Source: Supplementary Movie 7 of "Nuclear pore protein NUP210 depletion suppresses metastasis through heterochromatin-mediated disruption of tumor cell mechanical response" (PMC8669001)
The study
The authors use mouse mammary tumour cell lines, tumour transplantation in mice and human breast cancer data to ask what NUP210 does in metastasis, including in cell adhesion, response to the stiffness of the surroundings, and migration.

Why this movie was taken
It is the control recording of a random migration assay. It shows 4T1 mouse mammary tumour cells carrying a non-targeting guide RNA (sg-Ctrl), to be compared with separate movies of two Nup210 knockout clones. Cells were seeded sparsely in 96-well polystyrene plates. Nuclei are labelled with the live DNA dye Hoechst 33342 (grey/white); cell bodies are not labelled. Single panel, 20x objective, one image every 12 min for about 24 h, at 37 °C and 5% CO2. The clock printed at top left is in hours (0.0 to 24.2). Scale bar 20 µm.

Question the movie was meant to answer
How do control 4T1 cells move over a day, as followed by their nuclei, and how fast?

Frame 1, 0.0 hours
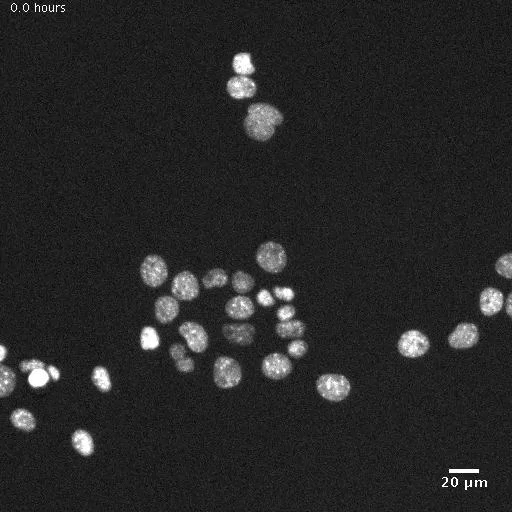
These are 4T1 cells, mouse mammary carcinoma cells that grow as loose epithelial islands but can also crawl singly. In crawling cells generally, actin pushes the front forward, integrin adhesions grip the substrate, and myosin contraction pulls the rear and nucleus along, with the nucleus tied to the cytoskeleton through LINC complexes. Polystyrene is very stiff, so adhesions can bear high tension. The non-targeting guide should leave NUP210 in the nuclear pores, making this the baseline for the knockouts. Hoechst shows only DNA, so nuclear displacement stands in for cell movement, and protrusions and cell contacts must be inferred.

At the start, the cells are unevenly spread: about twenty nuclei form a central island, with smaller groups and a few isolated cells around it and open substrate between. The gaps between neighbouring nuclei probably hold unlabelled cytoplasm. Most cells are in interphase, with smooth oval nuclei roughly 15–20 µm long, speckled by the AT-rich chromocentres typical of mouse chromatin. Nuclear size varies, including a large notched nucleus in the upper group that may be polyploid or two overlapping nuclei. Several small, bright nuclei have more compact DNA; they could belong to recently divided, poorly spread or dying cells. The intensely bright, round one in the left group could be mitotic or pyknotic. One frame cannot show speed or direction.

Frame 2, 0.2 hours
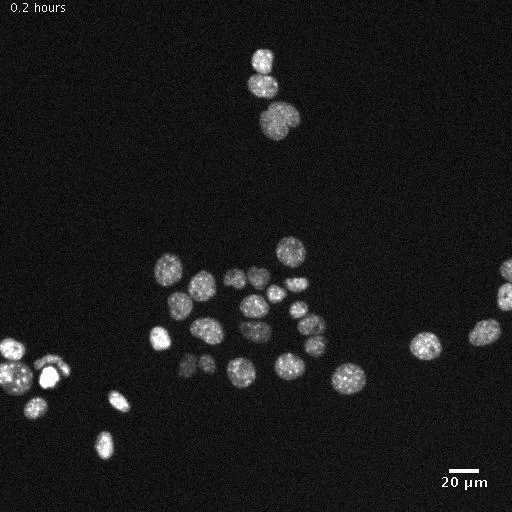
Most of these cells hold their positions relative to their neighbours, while a few loosely connected ones crawl. Nearly every nucleus shifts the same way by about 10 µm, in separated groups alike, so that part is almost certainly a field offset rather than migration. Against it, many island nuclei move only a few micrometres, as expected if cell contacts limit net crawling. The clearest mover is a compact, elongated nucleus between the left group and the island: it travels roughly 15 µm toward open substrate and turns, probably as myosin tension pulls it after a protrusion.

Inside the island, two small, dim nuclei that were touching now sit slightly apart and have reoriented, perhaps two neighbours or a binucleate cell.

In the left group, a crescent-shaped nucleus now curves around the very bright, round body. That body shows no metaphase plate or chromosome separation, yet it gives about twice the signal of a typical nucleus even with its centre saturated. A rounded cell with replicated or extra DNA, perhaps held in mitosis, is therefore at least as likely as a pyknotic cell being engulfed, though Hoechst uptake varies between cells and simple overlap remains possible.

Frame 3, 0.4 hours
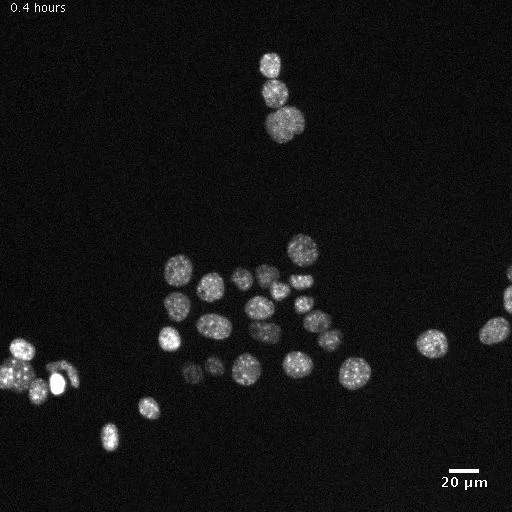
The loosely attached cells at the margins are crawling while the island mostly holds together. Apart from a shared shift of about 5 µm, again best read as field offset, the compact nucleus between the left group and the island travels about 15 µm toward the island. At roughly 75 µm/h, this burst is too short to give a sustained speed. The nucleus also becomes rounder, dimmer and more clearly speckled, perhaps because the cell flattens or because tension stretching the nucleus eases; a change in focus could contribute.

In the left group, the lowest nucleus moves about 10 µm up beside its neighbours, as a cell would when pulled in by protrusions or contacts. At the island's left edge, one nucleus shifts about 7 µm outward, so contacts there still permit some rearrangement.

The crescent-shaped nucleus and very bright body travel together, making chance overlap less likely. The body has become more oval without separating chromosomes, so it is not completing a normal mitosis; an arrested or rounded DNA-rich cell and an engulfed pyknotic one both remain open.

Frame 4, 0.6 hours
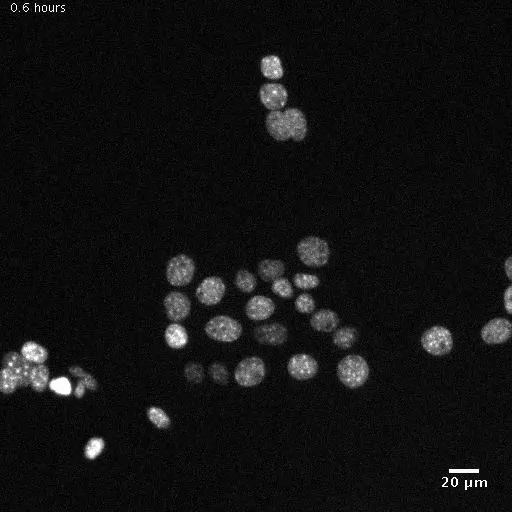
The loosely attached cells are now dispersing while the island rearranges internally. With little common shift, this is mostly real movement: the two single cells below the left group move apart, their nuclei going from about 32 to 47 µm separation. The one nearer the island elongates again along its path, consistent with renewed cytoskeletal tension on the nucleus. The other moves about 13 µm toward open substrate while turning, roughly 65 µm/h over one interval. At the island's right edge, one nucleus slides about 10 µm outward while others barely move, so contacts there are probably restraining cells unevenly.

In the left group, the crescent nucleus pulls away from the very bright body and becomes several lobes. This weakens the engulfment or entosis reading. Its lobes are dim rather than strongly condensed, so a multilobed nucleus or several small nuclei fit better than apoptotic fragmentation. The bright body turns angular but separates no chromosomes, so pyknosis and a stalled mitosis both remain possible. In the upper group, the large nucleus's cleft deepens, suggesting two abutting nuclei or one bilobed nucleus.

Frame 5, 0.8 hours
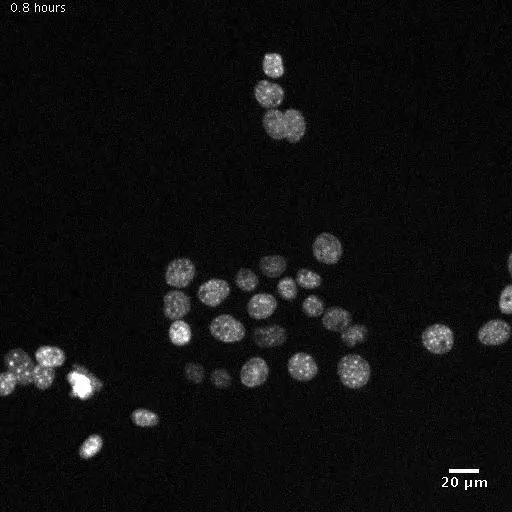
The cells at the island's upper right edge are spreading outward while their lower neighbours stay put, so this is real movement rather than field offset. Three nuclei there advance about 7–10 µm toward open substrate, perhaps because free-edge protrusions outpull their cell contacts. In the left group, the top nucleus likewise moves about 11 µm outward and lengthens along its path.

The two single cells stop dispersing: the one nearer the island doubles back about 9 µm, its nucleus turning to lie along the new path, while the other barely moves. Such switching suggests protrusions are being re-established on a new side, and that short bursts overstate net travel.

The very bright body travels about 14 µm onto the lobed nucleus and becomes ragged, with dimmer DNA around it. Their renewed association makes engulfment or entosis plausible again, though the lobes can no longer be resolved and overlap remains possible. No chromosome separation is visible, but the ragged, spreading outline fits abnormal chromosomes or a cell starting to flatten better than a shrinking pyknotic nucleus.

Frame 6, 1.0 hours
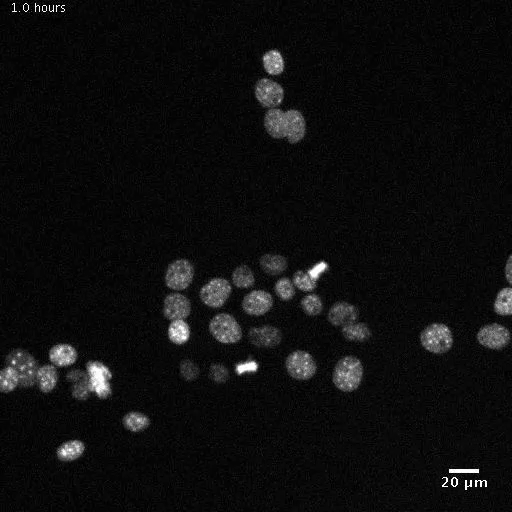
Two island cells have entered mitosis. Within 12 minutes, a large speckled nucleus at the upper right edge and another at the lower edge are each replaced by a compact bar of DNA about 14 µm long, most likely a metaphase plate seen edge-on. The nuclear envelope has probably broken down and spindle microtubules have aligned the chromosomes; no separation is visible yet. The upper cell's DNA shifts about 15 µm back toward the island, reversing its earlier outward movement. Mitotic rounding and retraction could explain this, so tracking would count it as speed without crawling.

The lower single cell resumes moving outward, about 14 µm, and its nucleus dims and broadens, probably as the cell flattens.

The very bright body crosses to the island side of the dim lobed nucleus, which is visible again, weakening stable engulfment. It also expands into a clumpy mass while keeping its total DNA signal, the opposite of pyknotic shrinkage, so exit from an abnormal mitosis, or flattening of a rounded DNA-rich cell, is now the likelier reading.

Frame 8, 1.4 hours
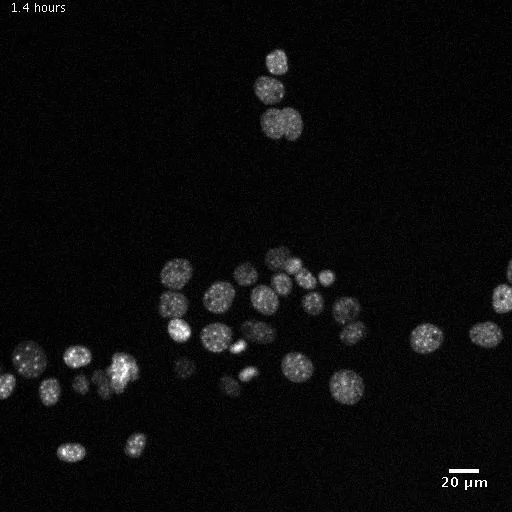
Both mitotic island cells have separated their chromosomes, confirming the earlier metaphase reading. By 1.2 hours each plate has become two parallel bars about 11–13 µm apart, as expected when separase cuts cohesin and the spindle pulls sisters apart. By 1.4 hours the sister sets are about 20–23 µm apart, dimmer and rounder, so chromatin is probably decondensing inside re-forming envelopes. The upper pair is rounder, perhaps slightly ahead. Cytokinesis cannot be seen, and this rapid separation is not migration.

In the left group, the very bright body travels about 15 µm toward the island while becoming a larger, dimmer, textured, lobed nucleus. This argues against pyknosis; a living cell decondensing its DNA, perhaps after failed mitosis, is likelier. The dim "lobed nucleus" beside it was apparently several bodies, since one now stands apart.

Neighbouring cells in that group spread apart, and the single cell nearer the island crawls about 16 µm away from both, its nucleus turning along its path.

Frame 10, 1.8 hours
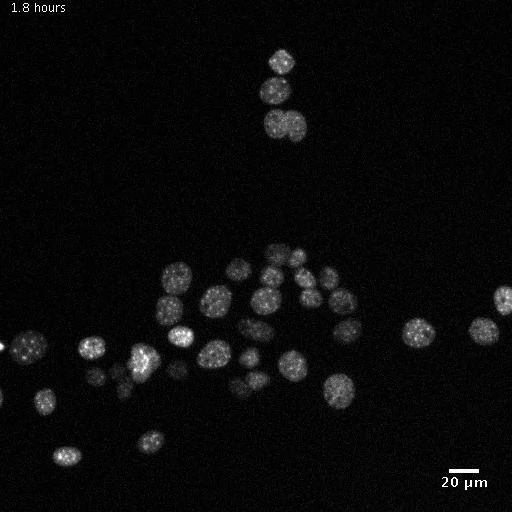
The two divisions are now leaving mitosis: all four daughters are rebuilding interphase nuclei. The lower pair changes from compact bars to dimmer, speckled ovals about 14–16 µm long, probably as chromatin decondenses and nuclear import through newly assembled pores swells the nuclei. Anaphase separation has ended, with the upper pair still about 25 µm apart and the lower pair drawing in from roughly 19 to 16 µm, perhaps as the daughters respread.

The left group is splitting. Its top cell travels about 11 µm toward the island while the one below moves 7 µm away, widening their gap from about 29 to 47 µm; cell contacts there are evidently too weak to hold them. The bright lobed nucleus advances about 15 µm toward the island, roughly 38 µm/h, and gains a smoother outline with bright internal creases, supporting a living cell with a folded nucleus, or overlapping nuclei. The dim bodies follow it, so they may belong to one multinucleate cell or to neighbours pulled along.

The single cell nearer the island moves about 10 µm, its nucleus again turning along its path.

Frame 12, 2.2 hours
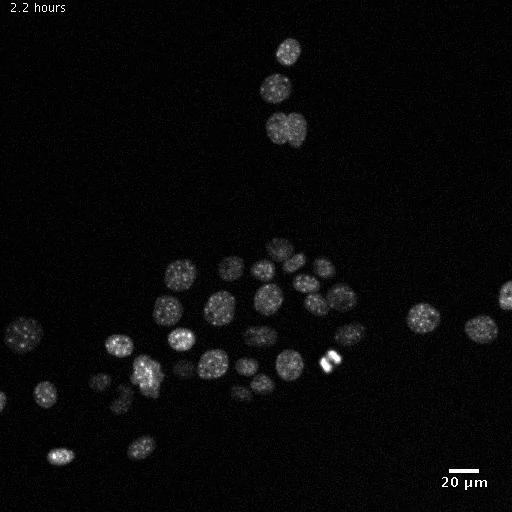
A third island cell has entered mitosis and reached early anaphase within 24 minutes. The large, evenly speckled nucleus at the lower right edge, probably in G2 or early prophase at 1.8 hours, is a compact, irregular chromosome mass by 2.0 hours; by 2.2 hours it is two parallel bars about 7 µm apart, so cohesin has probably just been cleaved. Its DNA moves about 15 µm toward the island during condensation, like the earlier upper mitotic cell. That repetition strengthens the idea that rounding and retraction draw edge cells inward, but crawling just beforehand remains possible.

The left group's top cell keeps crawling toward the island, covering about 18 µm (45 µm/h) in two similar steps, a persistent run rather than a burst. The bright lobed nucleus slows and deepens its indentations while staying textured, consistent with deformation of a living nucleus.

In the upper group, the top cell pulls outward about 8 µm while the two abutting lobes move together, consistent with a binucleate cell or tightly joined neighbours.

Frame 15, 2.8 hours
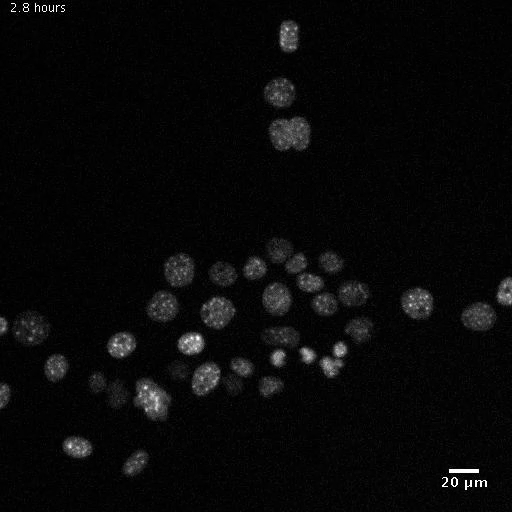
A fourth island cell has divided next to the third, whose own chromosomes separate unevenly. The fourth's large, speckled nucleus at the lower edge becomes a compact chromosome mass by 2.4 hours, two bars about 10 µm apart by 2.6, and dimmer, rounder sister sets about 20 µm apart by 2.8. Its DNA barely moves during condensation, so the inward shift in two earlier mitoses is not a general result of rounding. The third cell's sisters separate to about 17 µm by 2.4 hours, then draw in to about 13 µm, perhaps as cytokinesis ends and daughters respread. At 2.4 hours the larger sister set stretches an arm of chromatin toward the other, and by 2.8 it is three-lobed. Lagging or bridged chromosomes would explain both, though viewing angle could contribute.

The upper group's top cell pulls about 11 µm further outward, its nucleus lengthening along the path, while its neighbours drift the opposite way. A left-side cell crawls about 19 µm (32 µm/h). The lobed nucleus also travels about 15 µm, now along the island's margin rather than into it, supporting a living, motile cell.

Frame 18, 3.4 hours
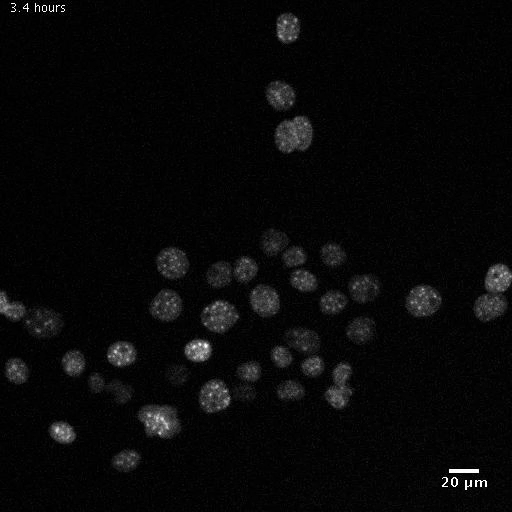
The newest daughters are re-entering interphase while the island loosens and expands. The fourth division's compact sister sets become dimmer, speckled nuclei about 14 µm across, most of the change coming by 3.0 hours, consistent with decondensation and nuclear import. They stay about 20 µm apart. The third division's pair travels 16–19 µm outward together, probably as the daughters respread, recovering ground lost during mitosis. One nucleus remains lobed after decondensing, which makes uneven reassembly or missegregation likelier than viewing angle alone. No new chromosome separation is visible.

Other lower-island nuclei slide 13–16 µm and the upper edge advances about 6 µm. These differing directions rule out a simple field offset; protrusive pull at free edges probably drives the expansion.

The large lobed nucleus turns and crawls about 16 µm outward (27 µm/h), leaving the dim bodies behind. Their gap grows from about 23 to 33 µm, so my suggestion of one multinucleate cell now looks unlikely.

Left-side cells crawl about 10–18 µm toward the island, while a lower one crawls about 14 µm away.

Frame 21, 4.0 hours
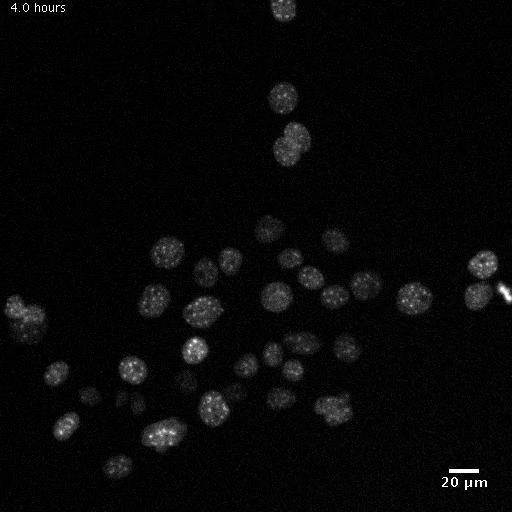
The island is pulling apart. Its left-hand cells crawl 7–12 µm outward while a central neighbour moves about 8 µm the other way, widening the gap between the two large nuclei at the split from about 32 to 50 µm, fastest in the last 12 minutes. Opposite traction has probably overcome weak cell contacts. The departing large nucleus lengthens and gains a small rear point, perhaps from residual tension.

The third division's daughters travel about 17 µm further outward, but their nuclei close into one lobed cluster by 3.6 hours. Overlapping daughters or failed cytokinesis would both fit, since membranes are unlabelled. Between the left group and the island, one dim body resolves into two about 12 µm apart, so the earlier count was too low.

At the far left, a bright nuclear pair and a large dim nucleus converge until they overlap, so those cells probably crawl over each other. Beyond the right edge of the island, a bright bar about 14 µm long enters view, probably a metaphase plate. One left-side cell crawls out of view, cutting its track short.

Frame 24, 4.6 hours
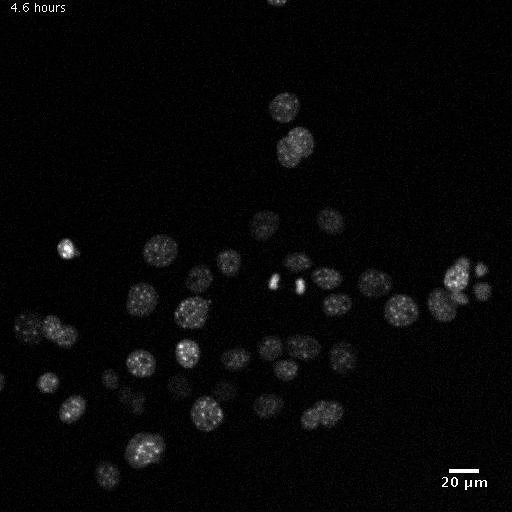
Three more divisions proceed as the population keeps spreading. The large central nucleus at the island's split becomes an irregular chromosome mass by 4.2 hours, a compact plate-like body by 4.4, and sister sets about 18 µm apart by 4.6. The last-minute widening I attributed to opposing traction may therefore partly reflect this cell rounding for mitosis. At the right, the plate separates by 4.2 hours, confirming metaphase, and its sisters are now dimmer, probably decondensing. A second condensed chromosome mass appears just beyond it at 4.2 hours and has separated by 4.6, so two neighbours there divide within about half an hour. Two interphase cells beside them crawl 19–25 µm toward the island.

The far-left nuclear pair travels about 27 µm (45 µm/h) to the island side of the dim nucleus, supporting crossing. The third division's cluster resolves into two abutting nuclei, leaving failed cytokinesis or closely packed daughters possible. The large lobed nucleus crawls another 17 µm outward.

Above the left group, a compact, clumpy nucleus appears by 4.4 hours where none lay before. It probably settled from the medium as a rounded, perhaps dying cell, so its arrival is not crawling.

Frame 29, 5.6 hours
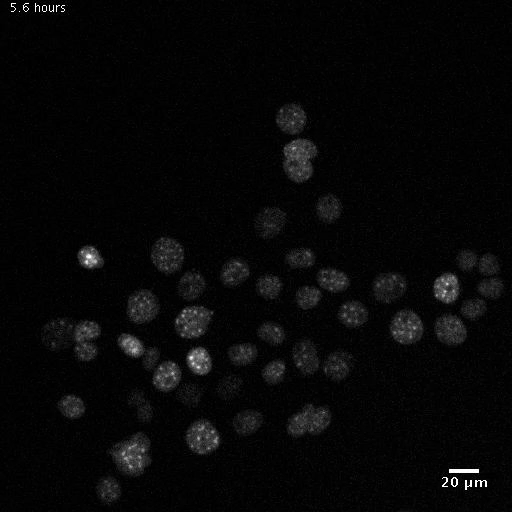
The left-hand cells are crawling in toward the island. The oval nucleus at the lower left covers about 31 µm in 48 min (39 µm/h), then jumps about 28 µm in 12 min, far more than its neighbours. Sudden release of a stretched rear can sling a cell forward like this, though brief detachment is possible. The far-left pair and the dim nucleus beside it travel inward about 20 µm together, side by side.

The central division's sister sets become dim, speckled nuclei by 4.8 hours and move from about 18 to 27 µm apart, consistent with decondensation and respreading. At the right, four small nuclei enlarge to about 14 µm and pull clear of the bright one they had overlapped, as expected for the daughters of the two neighbouring divisions rebuilding their nuclei and respreading.

The late-arriving clumpy nucleus enlarges and moves about 11 µm closer to its neighbour, making a living, attaching cell likelier than my dying-cell suggestion. No new mitosis appears.

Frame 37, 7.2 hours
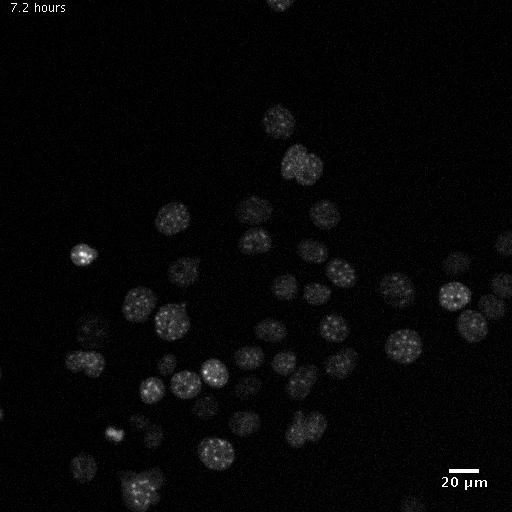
The lower-left cell stops crawling and probably enters mitosis. It covers about 23 µm inward between 5.8 and 6.2 hours, then nearly stalls; by 7.0 its nucleus is smaller and rounder, and by 7.2 its DNA is a bright, irregular mass about 13 µm long. That fits prometaphase or metaphase, but apoptotic condensation is not excluded until sisters separate.

A bright neighbour crawls about 33 µm to join two island-margin cells, its nucleus rounding, perhaps as traction eases with contact. Elsewhere the island frays: the upper-left cell moves about 24 µm outward, mostly after 6.6 hours, and another leaves the island to sit beside the dim upper cell.

On the right, the four small nuclei enlarge to about 18 µm. The upper two separate from 15 to 35 µm, while the lower two stay close, consistent with growing, dispersing daughters.

The far-left dim nucleus, which had travelled beside the pair, now passes above it, so these cells can still slide past each other.

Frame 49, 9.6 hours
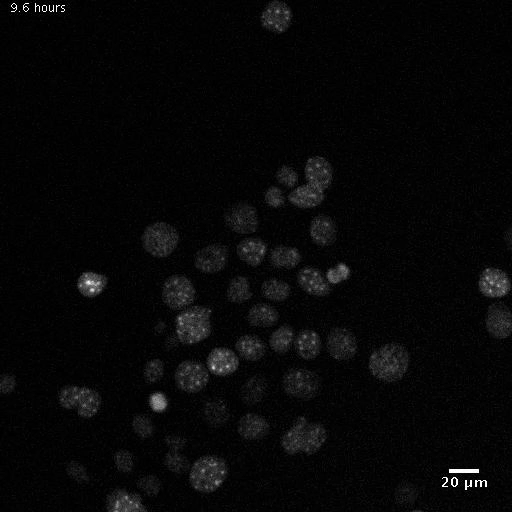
A wave of divisions runs through the margins while the island draws together again. The lower-left mass separates into sisters by 7.4 hours, confirming mitosis over apoptosis. Its neighbour condenses by 7.6 and separates by 8.0; all four daughters decondense into small, dim nuclei.

The upper group's top cell condenses by 8.8 hours, and by 9.2 its sister sets have been carried about 35 µm to the abutting pair. The island's right-hand cell condenses by 9.4 and is a two-part chromosome mass at 9.6, drawn in about 35 µm. Rounded cells were probably pulled in by retained attachments, so tracking would record this as fast migration. The far-left dim nucleus, very flat and faint by 8.6 hours, gives way to a compact mass beside a large island nucleus at 8.8 and to faint, separate bodies by 9.4, so it probably divides too. The lower-left bright nucleus also compacts to about 12 µm, either mitotic or apoptotic.

Flanking island cells converge from about 153 to 129 µm apart, countering the earlier fraying, while the right-hand group leaves, its bright nucleus netting about 27 µm. The third division's nuclei remain clustered, making failed cytokinesis likelier.

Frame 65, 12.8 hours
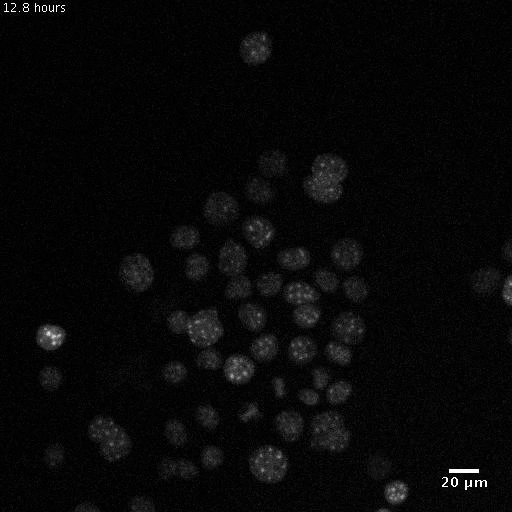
The island is growing by division while its shape is still being remodelled. The two condensed masses seen at 9.6 hours each become two small nuclei by 10.2, so the lower-left one was mitotic rather than apoptotic. By then the upper-left and far-right cells have also separated their chromosomes, with their DNA about 22 and 39 µm closer to the island. This repeated inward displacement strengthens the idea that retained attachments pull rounding edge cells in.

Inside the island, a nucleus becomes a plate by 10.6 hours and two sister sets by 10.8; one daughter passes over or under the large nucleus that carries the small rear point and emerges beyond it by 12.2. Another cell, at the lower right, divides by 12.2. At 12.8, compact chromosome masses replace two dim neighbours, probably two metaphases.

Crawling continues: an interphase cell moves about 30 µm outward into space at the left edge, and the large speckled lower cell nets about 40 µm. The isolated bright cell's nucleus compacts at 10.6, then relaxes undivided, suggesting transient rounding or squeezing.

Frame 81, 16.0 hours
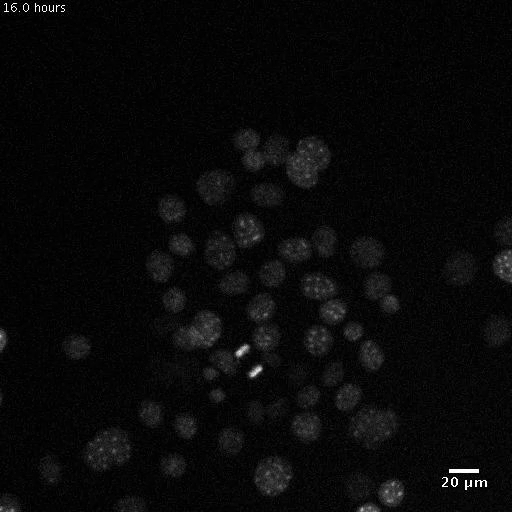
The cells are still cycling as well as moving, and mitosis itself causes some of the largest displacements. The isolated upper cell compacts its DNA by 13.8 hours; by 14.4 its sister sets, about 19 µm apart, lie about 46 µm nearer the island, and the daughters then settle against the upper group. The left-edge cell likewise separates its chromosomes by 13.4 hours, drawn in about 29 µm. Retained attachments probably reel in both rounding cells, though crawling could contribute. The right-edge cell crawls about 29 µm outward before its plate appears at 15.4 hours, returning only about 8 µm, so recoil varies.

Inside the island, the bright speckled nucleus becomes evenly textured by 15.4, probably in prophase, and is in anaphase at 16.0, its bars about 17 µm apart. A smaller neighbour separates its sisters by 15.4. Small, dim nuclei replace the two masses seen at 12.8, consistent with both dividing.

The lower-right lobed cluster travels about 29 µm outward as one unit, further favouring a binucleate cell.

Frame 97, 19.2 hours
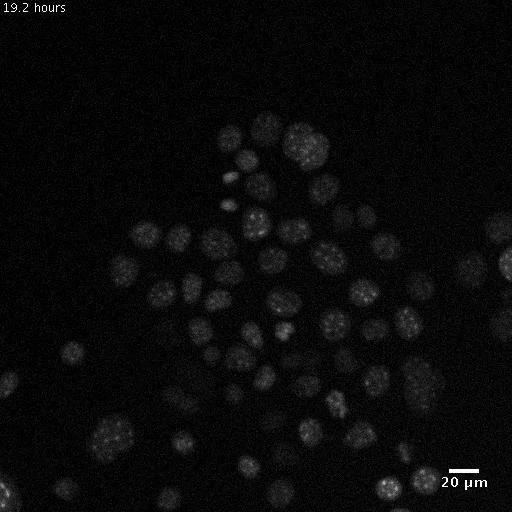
The island keeps growing by division while its edge cells are pulled in and then respread. The 16.0-hour anaphase ends in two interphase-like nuclei about 29 µm apart, and five more cells separate their chromosomes. A right-side cell does so by 16.6 hours; a left-side cell and the large lower cell both form plates by 17.0 and are separated by 17.2. A small lower-left cell condenses by 16.6 and, carried against its neighbour, is also two sets by 17.2. The upper-left cell is a clumpy chromosome mass at 18.6 hours, and its sisters lie about 18 µm apart by 19.2.

The lower cell's DNA moves about 26 µm inward in the 24 minutes before its plate appears, and the upper-left DNA about 22 µm, again fitting recoil along retained attachments. The lower daughters then spread from 21 to 33 µm apart. At 19.2 hours, two more nuclei inside the island look clumpy and compact, probably prometaphase.

Interphase crawling continues: the left-edge cell moves about 24 µm outward by 18.2 hours, then stalls. The lower-right lobed cluster travels about 42 µm along the margin without separating, further support for a binucleate cell.

